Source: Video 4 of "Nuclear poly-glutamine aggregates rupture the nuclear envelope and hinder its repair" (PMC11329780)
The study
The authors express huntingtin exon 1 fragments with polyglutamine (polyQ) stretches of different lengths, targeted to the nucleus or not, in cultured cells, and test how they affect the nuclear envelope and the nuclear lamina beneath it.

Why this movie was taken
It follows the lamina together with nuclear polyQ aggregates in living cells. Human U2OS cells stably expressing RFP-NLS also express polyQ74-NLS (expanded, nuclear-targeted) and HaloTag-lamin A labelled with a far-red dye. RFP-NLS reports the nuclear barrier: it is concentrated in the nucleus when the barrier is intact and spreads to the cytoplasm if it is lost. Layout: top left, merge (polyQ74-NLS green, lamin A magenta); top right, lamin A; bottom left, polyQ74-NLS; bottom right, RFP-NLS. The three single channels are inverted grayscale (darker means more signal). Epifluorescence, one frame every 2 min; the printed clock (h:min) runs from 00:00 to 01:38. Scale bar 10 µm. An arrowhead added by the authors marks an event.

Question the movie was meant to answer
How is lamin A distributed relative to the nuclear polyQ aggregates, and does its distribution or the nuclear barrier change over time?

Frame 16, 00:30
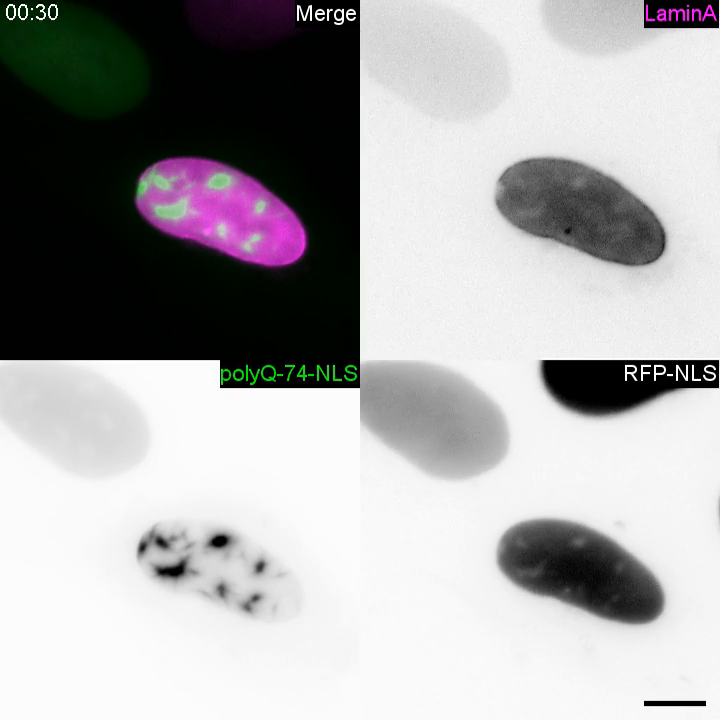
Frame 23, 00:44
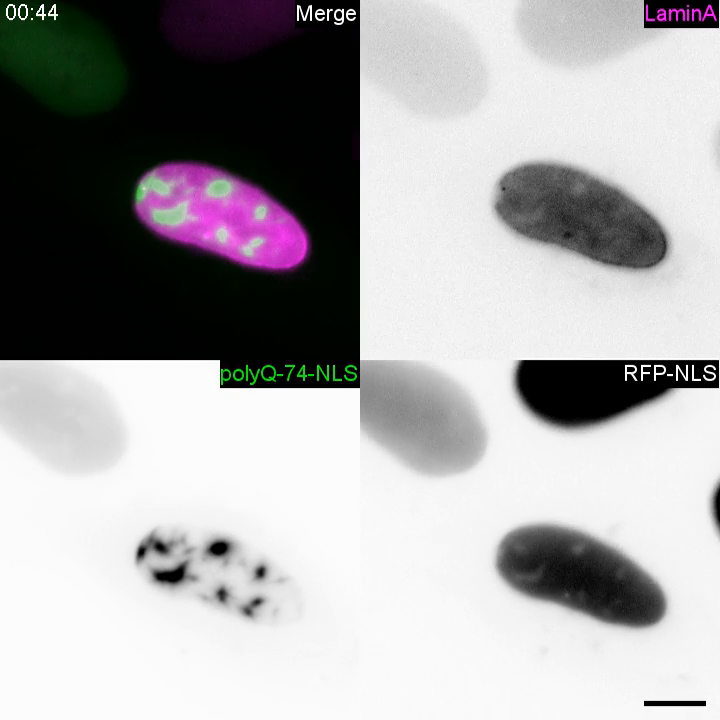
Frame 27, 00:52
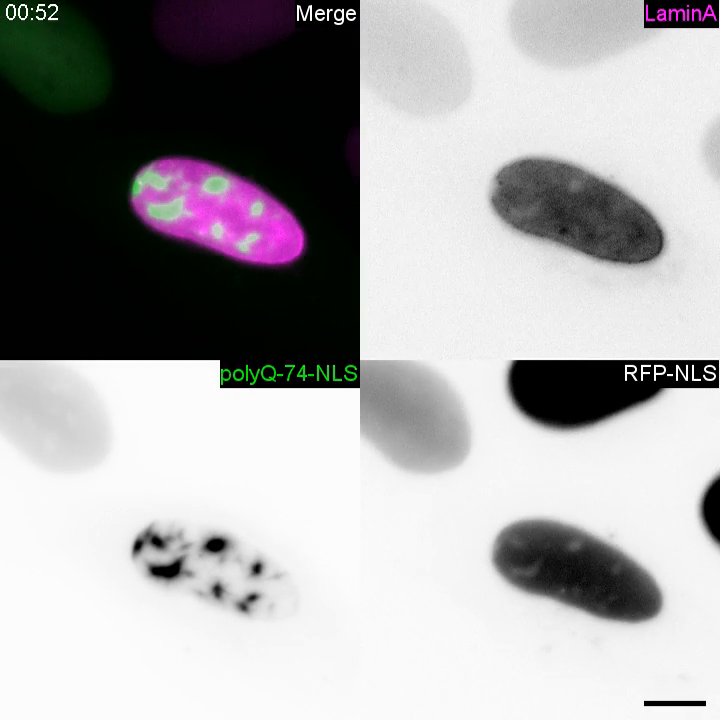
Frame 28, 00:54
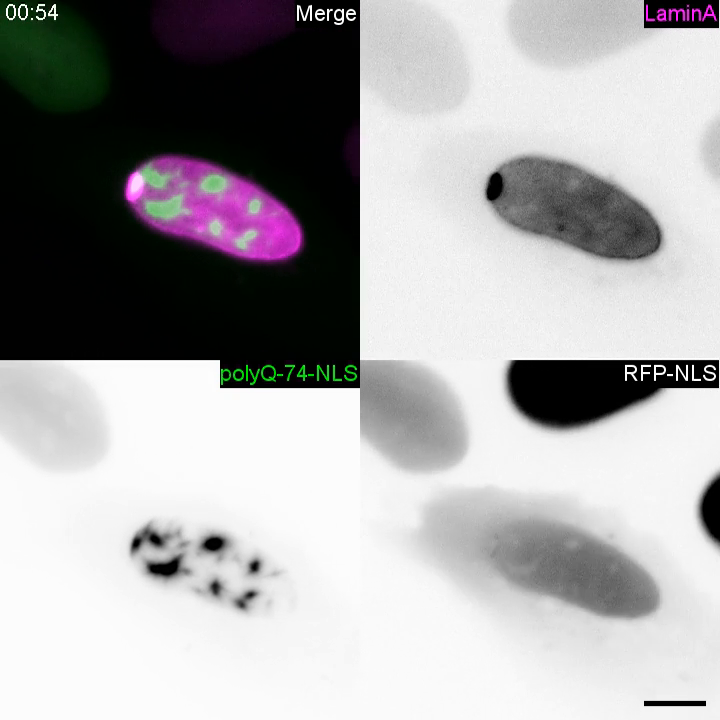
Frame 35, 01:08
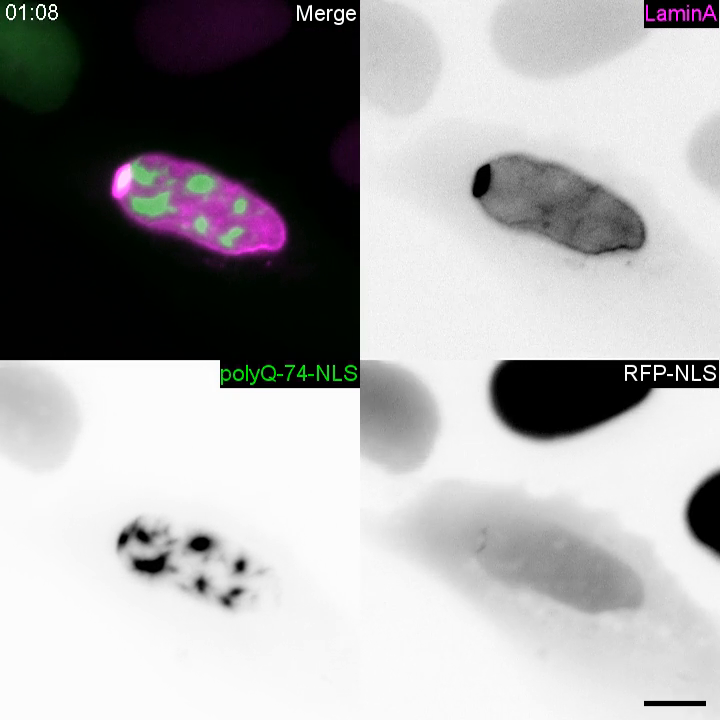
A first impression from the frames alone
A small lamin A focus marks the future rupture site about 16-18 min before RFP-NLS leaks. Seen: a compact lamin A focus becomes visible at about 00:36, is clearest around 00:38-00:44, fades by 00:52, and lies where the large plaque forms at 00:54. RFP-NLS shows no cytoplasmic rise during this time. Established from other cells: mobile A-type lamin gathers at exposed chromatin after rupture. Inference: the focus could mark a micro-breach plugged by lamin or fibril, a one-membrane failure that leaks nothing, or lamin bunching as the mesh gives way. Failure in steps, with a locally plugged first lesion, is not covered by the background. Caveat: the older focus near the long edge blurs as this one sharpens, so a tilt could have revealed it.

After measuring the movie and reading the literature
Lamin speck before rupture: real, already reported
In the one nucleus filmed, a tiny speck of lamin A becomes visible over a protein aggregate at the nuclear edge about 20 minutes before the nucleus ruptures there, but the focus shifts as it appears, and the authors already report this kind of pre-rupture build-up in another cell.

In the one nucleus filmed with lamin A (1 of 1 ruptures), a compact lamin A spot becomes visible at the aggregate-rich tip before the nucleus ruptures there. Followed in the coordinates of the polyQ cluster, its contrast is near or below zero through frame 16, 12-15 at frames 17-18, 46 at frame 21 and 22 at frame 27; random sites reach about 11-17 at their 95th percentile. It lies inside the outline of the plaque of frame 28, off its centre. Cytoplasmic RFP-NLS stays flat until that frame and then jumps, so the spot leads measurable leakage by 20-22 min.

The tests that would decide what it means are missing or went against the claim. Between frames 18 and 22 the focal plane shifts: this nucleus and its neighbours lose sharpness together, and the spot's contrast follows that loss closely while it appears (Spearman -0.94, six frames). The older lamin spot blurs as the new one sharpens. There is no z-stack, no second edge cluster that stayed intact, and no marker of a breach. None of six other aggregates gained a lamin spot, but all lie deeper in the outline and are poor controls.

Some evidence still favours real accumulation. The spot is narrow when first fitted and brightens at nearly constant width, and a copy blurred as much as the old spot would have been visible in frames 13-16. After frame 21 its contrast no longer follows sharpness. A stronger blur could have hidden it, however. I put accumulation at about 50% and refocusing at about 45%. A plugged micro-breach has no direct support: nothing leaks, and lamin fills the site within one interval once the barrier fails. Lamin recruitment after rupture is established; extending it to an intact barrier is inference.

The paper already reports the phenomenon. Its text says lamin A occasionally accumulates at aggregates before rupture, possibly as reinforcement, and Fig. S2 H arrows such a spot in another cell 20-28 min before the labelled rupture. Of the two further lamin A cells in stills, that one shows it and the Fig. S2 F cell does not, which agrees with "occasional". Fig. 2 F shows the present cell but marks only depletion and scar. The other movies opened have no lamin channel.

What remains is one further, unremarked example, weakened by a focus shift. It does not show that a spot predicts or causes rupture. Z-stacks of lamin A with BAF or cGAS, scored against edge aggregates that never rupture, would be needed.

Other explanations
1) Pre-existing lamin spot on the upper or lower surface brought into focus, about 45%. For: the spot rises in step with blur of the nucleus and its neighbours, the old focus blurs, and more small maxima appear. Against: constant narrow width while brightening; blur equal to the old focus cannot hide it. Tilt of this nucleus alone is less favoured since neighbours blur too. 
2) Micro-breach plugged by lamin or fibril: about 5%, a subset of the accumulation reading. For: A-type lamins gather at ruptures (PMC8909658, PMC9617480). Against: no RFP-NLS rise until frame 28, then lamin fills the site to display saturation within one interval; no breach marker. 
3) Lamin bunching as a mesh gap opens: also a subset, not separable from reinforcement; the notch precedes the spot. 
4) Noise or compression: under 2%; it persists 9-11 frames above controls. 
5) polyQ bleed-through: unlikely, since the cluster is bright while lamin there is low and the spot is much smaller.

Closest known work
Nearest: PMC11329780 (source, opened): same construct, same kind of event at an aggregate, 20-28 min before the labelled rupture; differs in being another cell, read as reinforcement. What is left as new: one further, unremarked example in the Video 4 cell, lying within the later scar. PMC8909658 (opened, keyword passages): mobile A-type lamins recruited to laser ruptures through BAF, after rupture. PMC9617480 (opened, keyword passages): nucleoplasmic lamin C, and modestly overexpressed lamin A, gather at laser ruptures, again after rupture. PMC8928808 (abstract only): lamina dilution at high curvature favours rupture. PMC2593798 (abstract only): huntingtin aggregates focally distort the lamin B1-stained envelope; no rupture described in the abstract.

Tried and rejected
Rigid registration returned nothing; replaced by template matching on polyQ. Segmentation picked a neighbour in frames 20 and 24; rows ignored. Raw gradient sharpness was confounded by neighbour brightness; normalised sharpness used. Spot fits before frame 17 hit bounds or failed and were not used. The automatic new-spot and per-aggregate search was contaminated by the rim at the pole and is not used for the rise; apparent later pole spots at frames 23 and 26 are not claimed as new, since in a check maxima near those places already had high values before (27.9 at the lower one, 39.0 near the upper rim). Tilt of this nucleus alone rejected as main cause.

